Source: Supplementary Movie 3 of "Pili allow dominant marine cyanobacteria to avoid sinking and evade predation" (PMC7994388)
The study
The authors work with the marine cyanobacterium Synechococcus sp. WH7803, which makes long, thin type IV pili, and with a mutant lacking the pilin genes pilA1 and pilE. They test what the pili do for cells living suspended in water.

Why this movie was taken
It is an example from the single-cell tracking. The cell is wild type (label in frame); a companion movie shows a tracked mutant cell. Cells were in a sealed glass capillary (1 x 1 mm inside) held vertically, left to settle for 30-60 min, then filmed in dark field. Cells are unlabelled: the brighter spot is scattered light, and the blue is presumably false colour. One panel. The coloured line is the track, dark red (early) to yellow (late); the magenta circle appears to mark the tracked position. One frame per second; clock from 1 to 106 s. Scale bar 5 µm. The paper does not say which image edge is up; presumably the top.

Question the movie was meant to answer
How does a suspended wild-type cell move over this time, and is there any net vertical displacement?

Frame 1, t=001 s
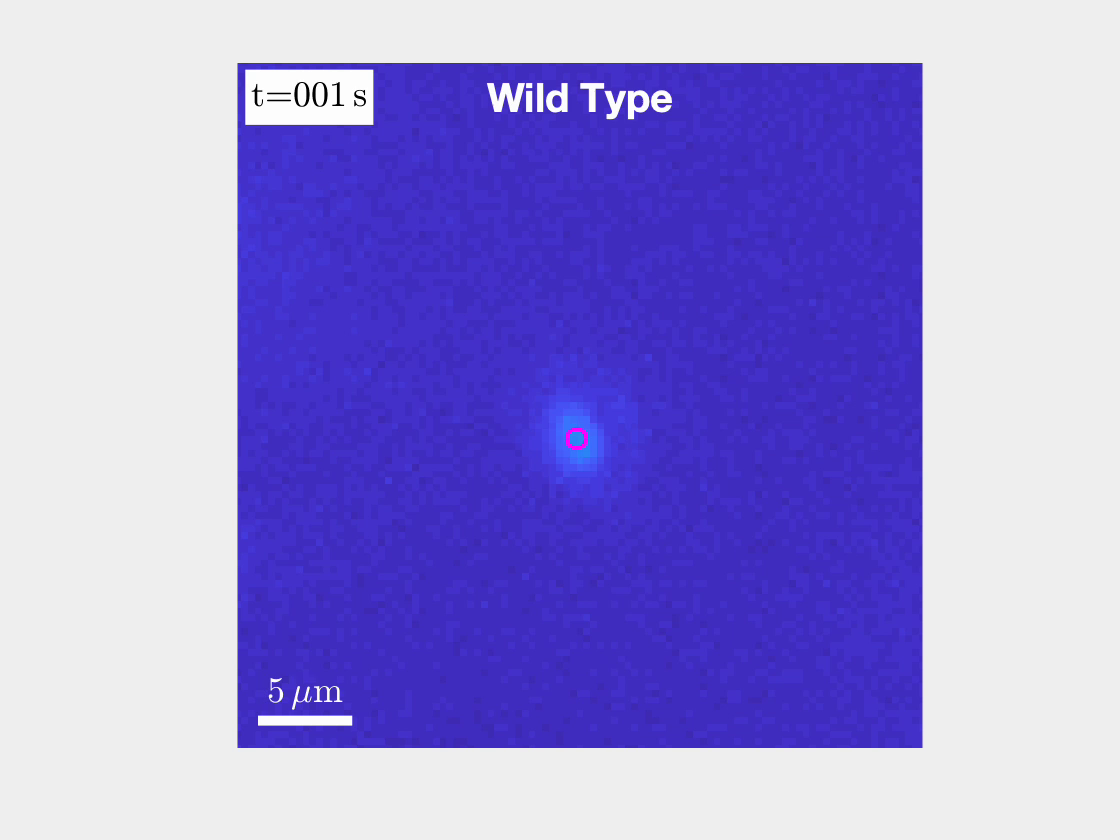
The organism is a single wild-type Synechococcus WH7803, a photosynthetic marine bacterium roughly 1 µm across that is not known to swim. Its type IV pili are filaments of pilin subunits, assembled by an envelope machine; in other bacteria, cycles of extension and retraction can drag cells over surfaces or take up DNA. A cell suspended in open water has nothing to pull against, so the pili here would more likely act passively, as long, thin threads adding drag against water for little added mass.

The experiment pits gravity against that drag. A cell slightly denser than seawater should sink, by my estimate at a few hundredths of a micrometre per second, while thermal collisions jostle it several micrometres over the same 105 s. One track therefore mixes sinking, Brownian motion and any residual convection in the capillary.

At 1 s the cell appears suspended alone, with no neighbour or wall in view and no track yet, so its motion is still unknown. Its scattered light spreads over about 3–4 µm, with a fainter halo, wider than the cell itself and probably partly defocused, so the slight elongation cannot establish cell shape or division. The pili are not resolved; their presence is inferred from the strain.

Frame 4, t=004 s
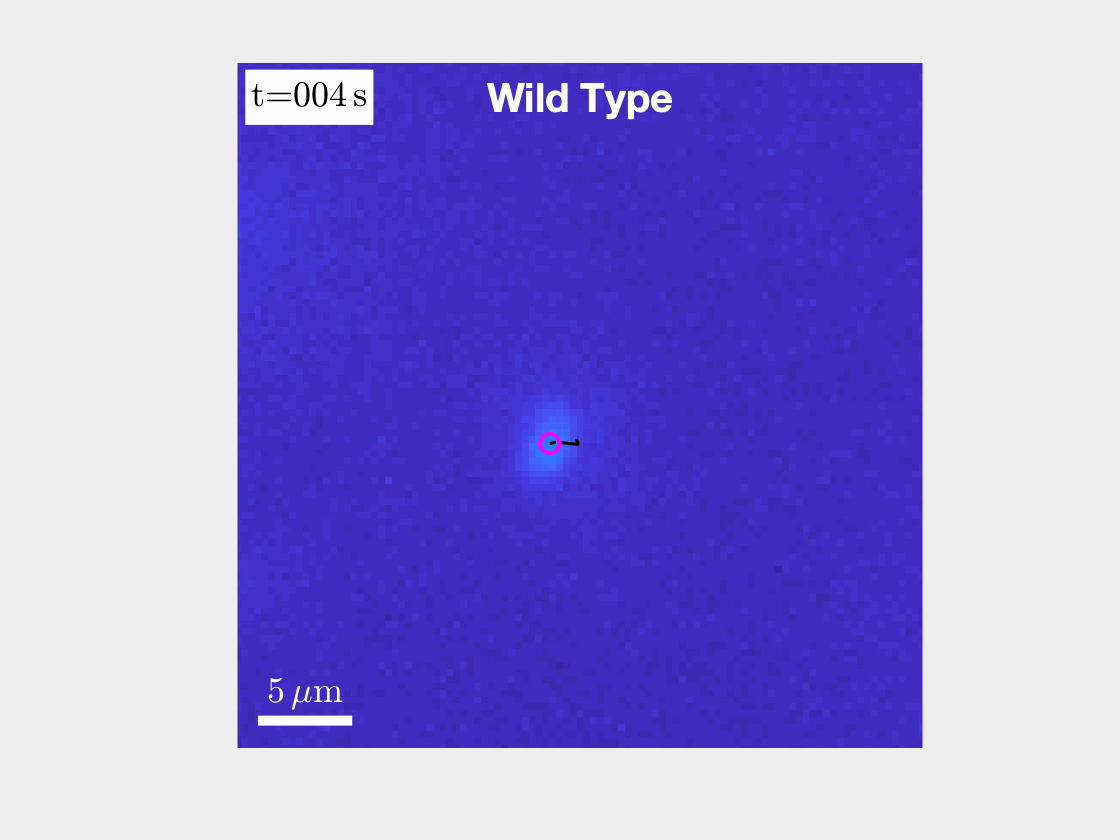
The cell is wandering in a way that thermal collisions alone could produce. In its first second it shifts about 0.3–0.4 µm, mostly toward the presumed bottom, then about 1.2 µm almost purely sideways, then only about 0.3–0.4 µm further. By 4 s it lies roughly 1.5 µm to the side of its start but only about 0.3 µm lower. A bare 1 µm sphere in water would typically diffuse about 1.5 µm along each axis in 3 s, so neither propulsion nor pilus pulling is needed. Weak convection could add to the sideways motion. Sinking at the rate estimated earlier would contribute only about 0.1 µm, so the small drop says nothing yet about gravity.

The long axis of the cell's scattered light also swings, most clearly between 3 and 4 s. Probably an elongated cell or dividing pair is tumbling by rotational diffusion, which is fast enough at this size, though changing focus could also reshape the spot.

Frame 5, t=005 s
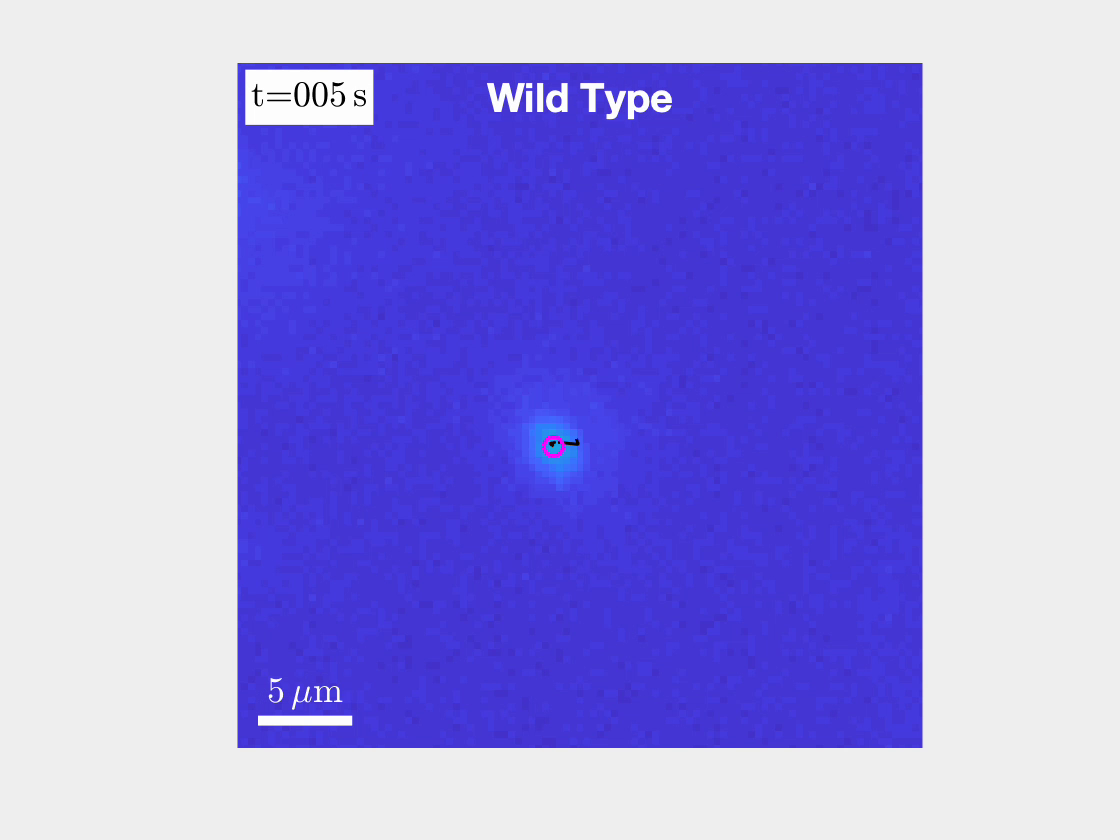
The cell now turns back on itself, as expected if random thermal collisions are moving it. It steps only about 0.3 µm, partly back toward its start and slightly toward the presumed bottom, leaving it about 1.3 µm to the side and roughly 0.4 µm lower. The reversal weakens the idea that steady convection caused the earlier sideways jump, and the small drop still cannot be separated from noise.

Three of the four steps so far are about 0.4 µm or less, whereas a bare 1 µm sphere would typically move about 1.2 µm per second in the plane. Extra drag from pili, or simply a larger cell or pair, could slow diffusion this way, but four steps are too few to tell.

The cell's scattered light is more compact and its long axis has swung again, which fits continued tumbling; a shift toward focus could also sharpen it. It is brighter too, although the whole background also rose.

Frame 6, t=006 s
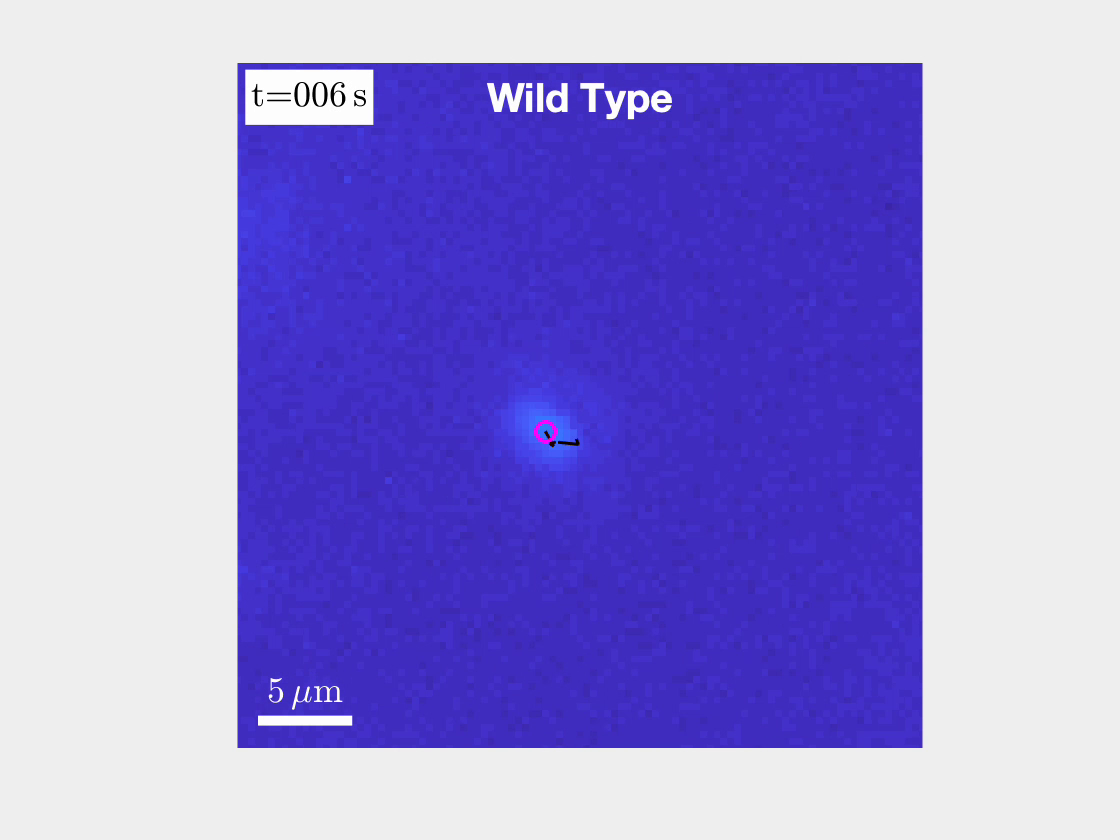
The cell now moves against gravity, toward the presumed top, which shows how easily thermal collisions outweigh its weight over one second. It rises about 0.8 µm and shifts about 0.4 µm further from its start sideways, so the early drop is erased and it sits roughly 0.4 µm above where it began. That is more than ten times the sinking I estimated for one second, yet within the usual thermal range for a bare 1 µm sphere, so neither buoyancy nor pilus activity is needed. A brief upward current remains possible.

This longer step, about 0.9 µm, softens the impression of slow motion. The five steps together still suggest diffusion at roughly a third of the bare-sphere value, but the sample is too small to credit pili.

The cell's scattered light is dimmer and stretched along a new diagonal. The cell has probably tumbled again or left focus, which also makes its tracked centre slightly less certain.

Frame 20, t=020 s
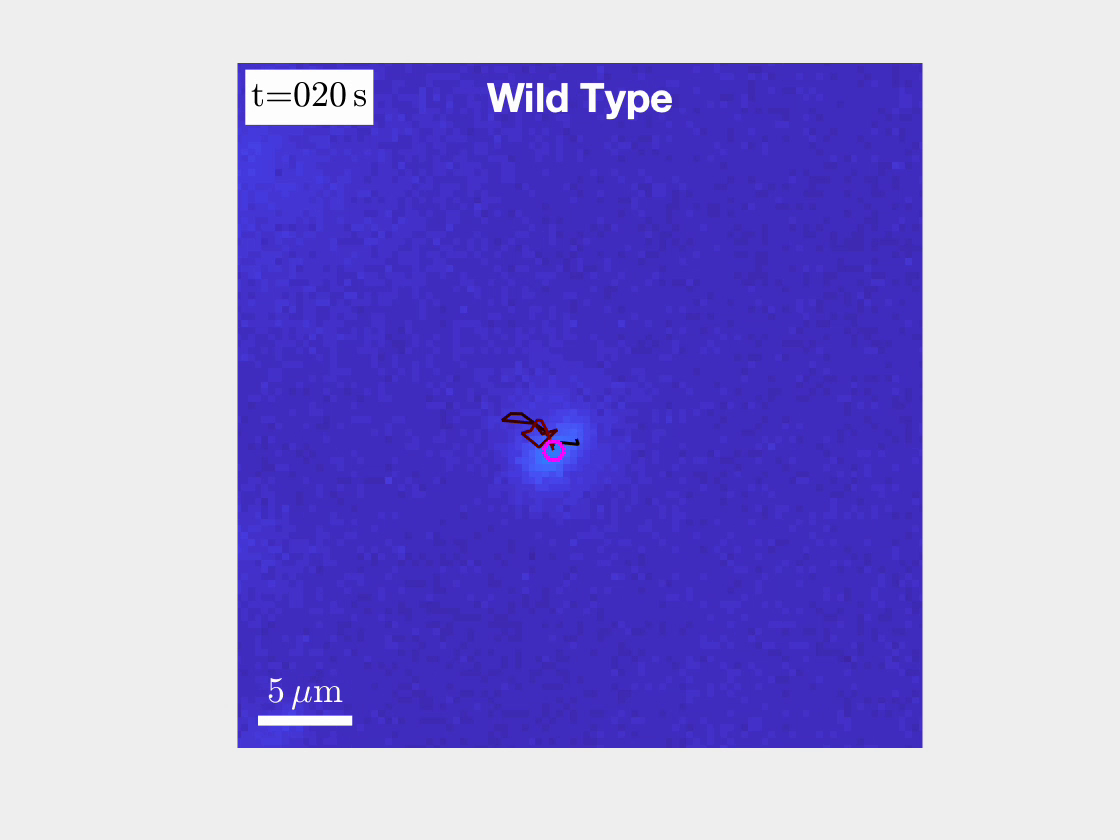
The cell keeps doubling back on itself, the signature of a diffusing body rather than one swimming or hauling on a pilus. It first drifts away to about 4 µm sideways from its start and 1.3 µm above it, and by 11 s has swung back about 2 µm. It then loops within roughly 2 µm, including a drop of about 1.6 µm from 18 to 20 s. These reversals argue further against a steady current.

After 19 s the cell is only about 1.3 µm to the side and 0.6 µm lower. My estimated sinking rate would give a similar drop, but thermal motion would scatter it by 3–4 µm, so neither sinking nor suspension can be inferred.

Several steps now reach 1–2 µm. Taken together, the 19 steps suggest diffusion at about half the bare-sphere value, so the cell still moves as something larger or more draggy than a 1 µm sphere. A cell pair could explain that as well as pili. A faint, unfocused scatterer, perhaps another cell, appears about 16 µm away around 13–15 s, with no obvious response.

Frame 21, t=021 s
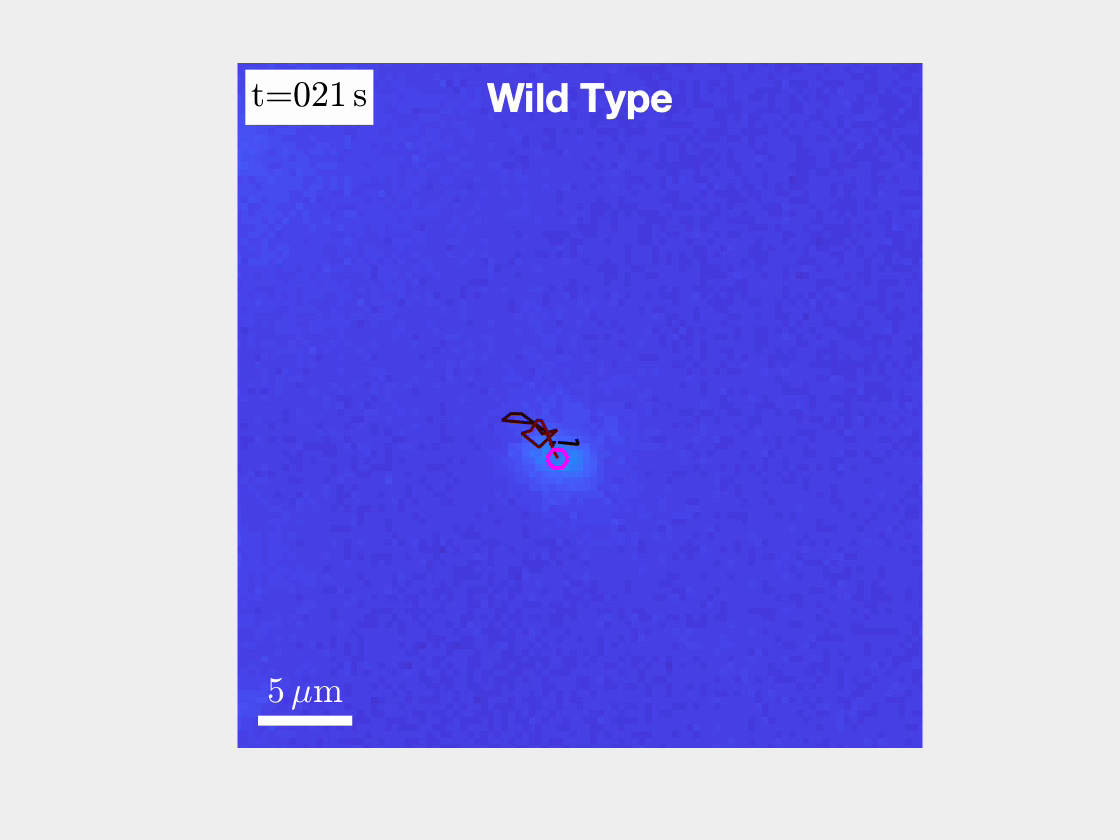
The cell keeps drifting toward the presumed bottom, though far too fast for its own weight to explain. It drops about 0.4 µm and moves about 0.25 µm back toward its start sideways, making roughly 2 µm of descent since 18 s. My sinking estimate allows only about 0.1 µm in that time, whereas a bare 1 µm sphere would typically diffuse about 1.5 µm along one axis. A short thermal run is therefore enough, although a brief downward current is possible. The cell now lies about 1 µm below its start, still well within thermal scatter.

Its scattered light changes from a diagonal, almost two-lobed shape to a flatter, more sideways one. This fits a dividing pair or elongated cell tumbling by tens of degrees in a second, though defocus could mimic it and shift the tracked centre. If it is tumbling, any pili are not strongly hindering rotation, even though long, stiff threads should resist turning more than translation.

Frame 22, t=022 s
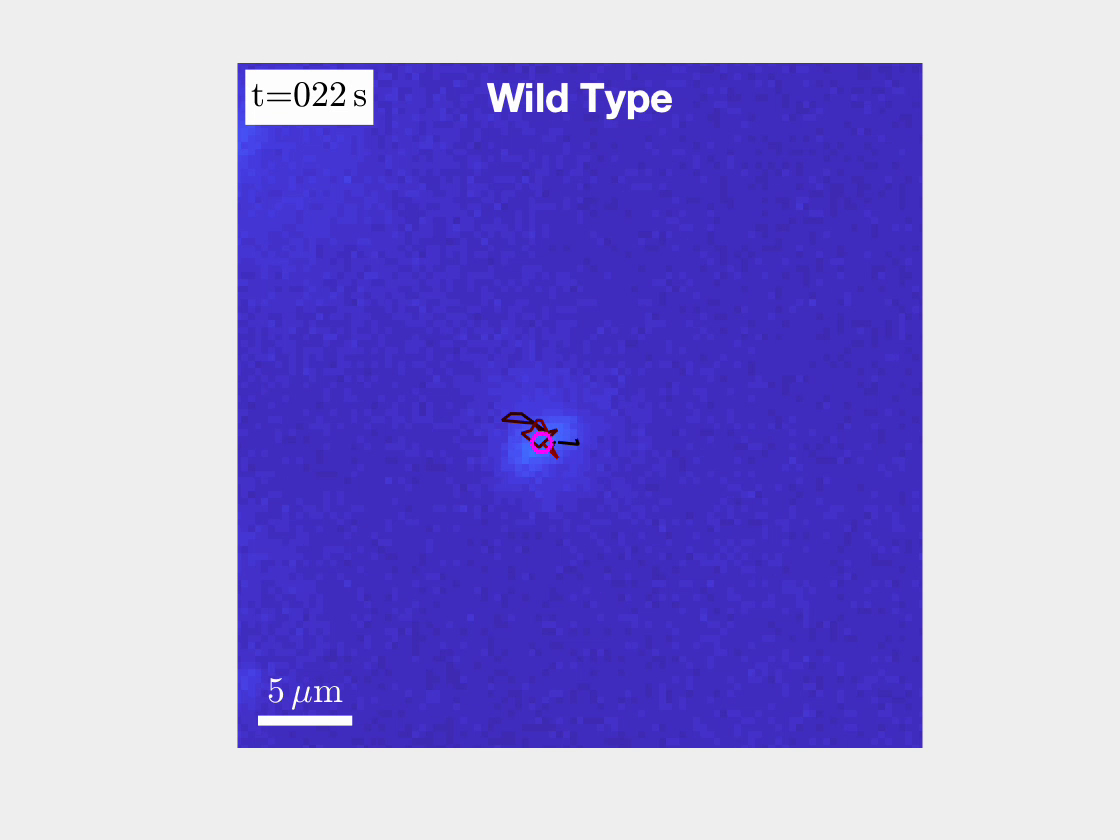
The cell reverses and climbs, undoing most of its recent descent, as expected if collisions with water molecules drive it and successive steps are unrelated. It rises about 0.8 µm and moves about 0.8 µm away from its start sideways. This step of roughly 1.2 µm is typical of a bare 1 µm sphere over one second, so it gives no hint of slowing by pili. The turn also weakens the idea of a downward current, since the flow would have to switch within a second.

After 21 s the cell is almost level with its start, only about 0.1 µm lower, and about 1.9 µm to the side. That does not show suspension: the 0.6 µm or so of sinking I would expect could easily be hidden by thermal scatter of about 4 µm.

The cell's scattered light has swung from nearly sideways to a clear diagonal, consistent with continued tumbling, though a focus change could contribute.

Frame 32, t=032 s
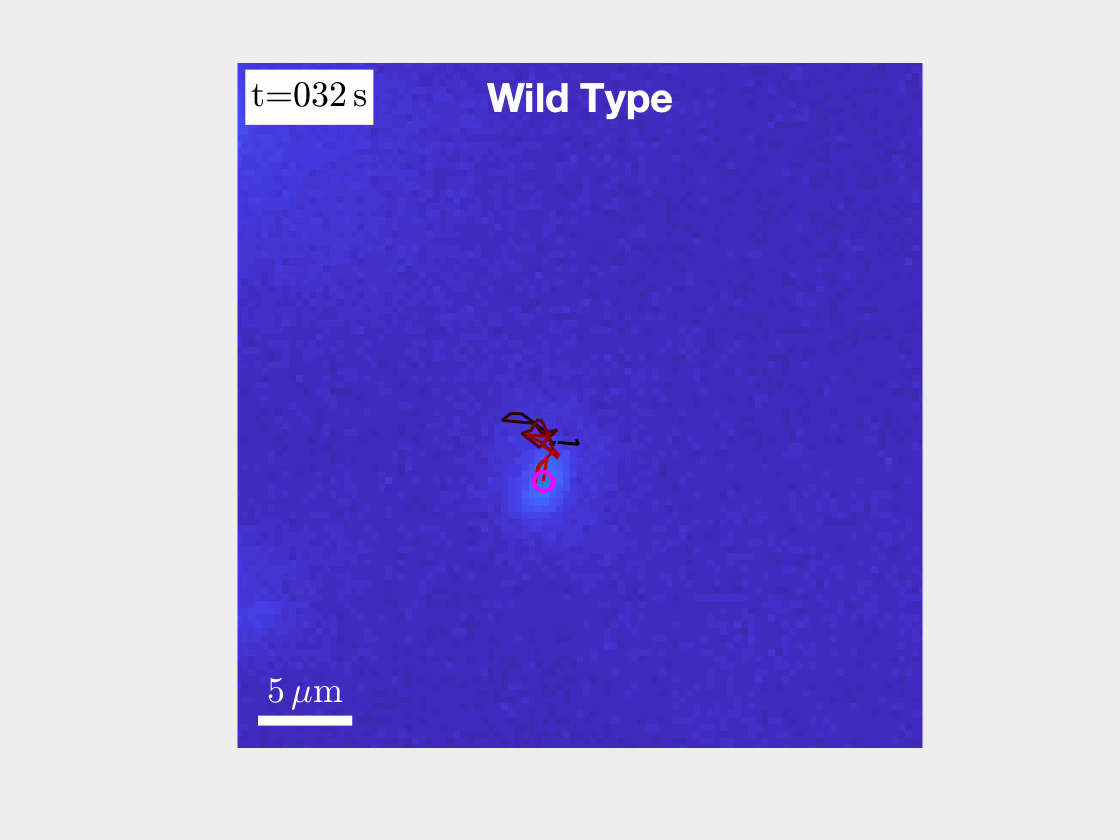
The cell slips below the region it has occupied so far, but in an abrupt, partly reversed way that points to thermal collisions rather than steady sinking. Until 27 s it hovers within about 1 µm of its 22 s position. It then drops nearly 2 µm by 29 s, rises about 1.2 µm in the next second and falls about 0.9 µm again by 32 s.

The net descent over these 10 s is about 2.1 µm. My estimated sinking would supply only about 0.3 µm, while a bare 1 µm sphere would typically diffuse nearly 3 µm vertically. The quick rebound makes a lasting downward current unlikely.

The cell is now about 2.2 µm below its start, still well inside the roughly 5 µm thermal scatter expected after 31 s, so net settling remains unproven.

The long axis of its scattered light keeps swinging, consistent with tumbling. The brightest part lies slightly off the tracked point, so rotation or defocus may contribute a few tenths of a micrometre to single steps.

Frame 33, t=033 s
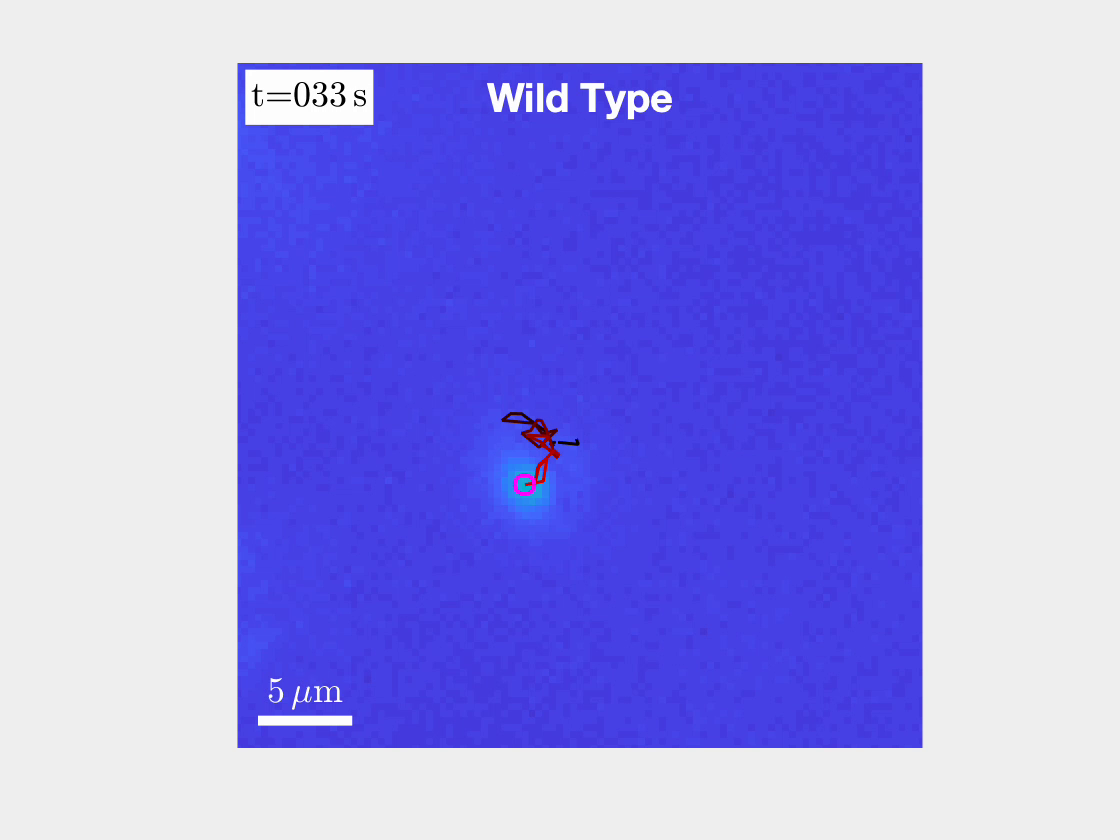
The cell's descent all but stops and its motion turns sideways, as expected if gravity is too weak to set the direction of individual thermal steps. It moves about 1 µm further from its start sideways but only about 0.2 µm toward the presumed bottom. The whole patch of scattered light shifts by the same amounts, so this is displacement of the cell. The distance is ordinary for one second of diffusion, so pili need not be pulling the cell.

The cell now lies about 2.4 µm below its start and 2.8 µm to the side. Similar displacements along both axes give no sign that gravity dominates.

Its scattered light changes from elongated to rounder and more concentrated. An elongated cell or pair may have turned partly end-on, or the cell may have moved nearer focus; the background brightened too, so intensity alone cannot decide.

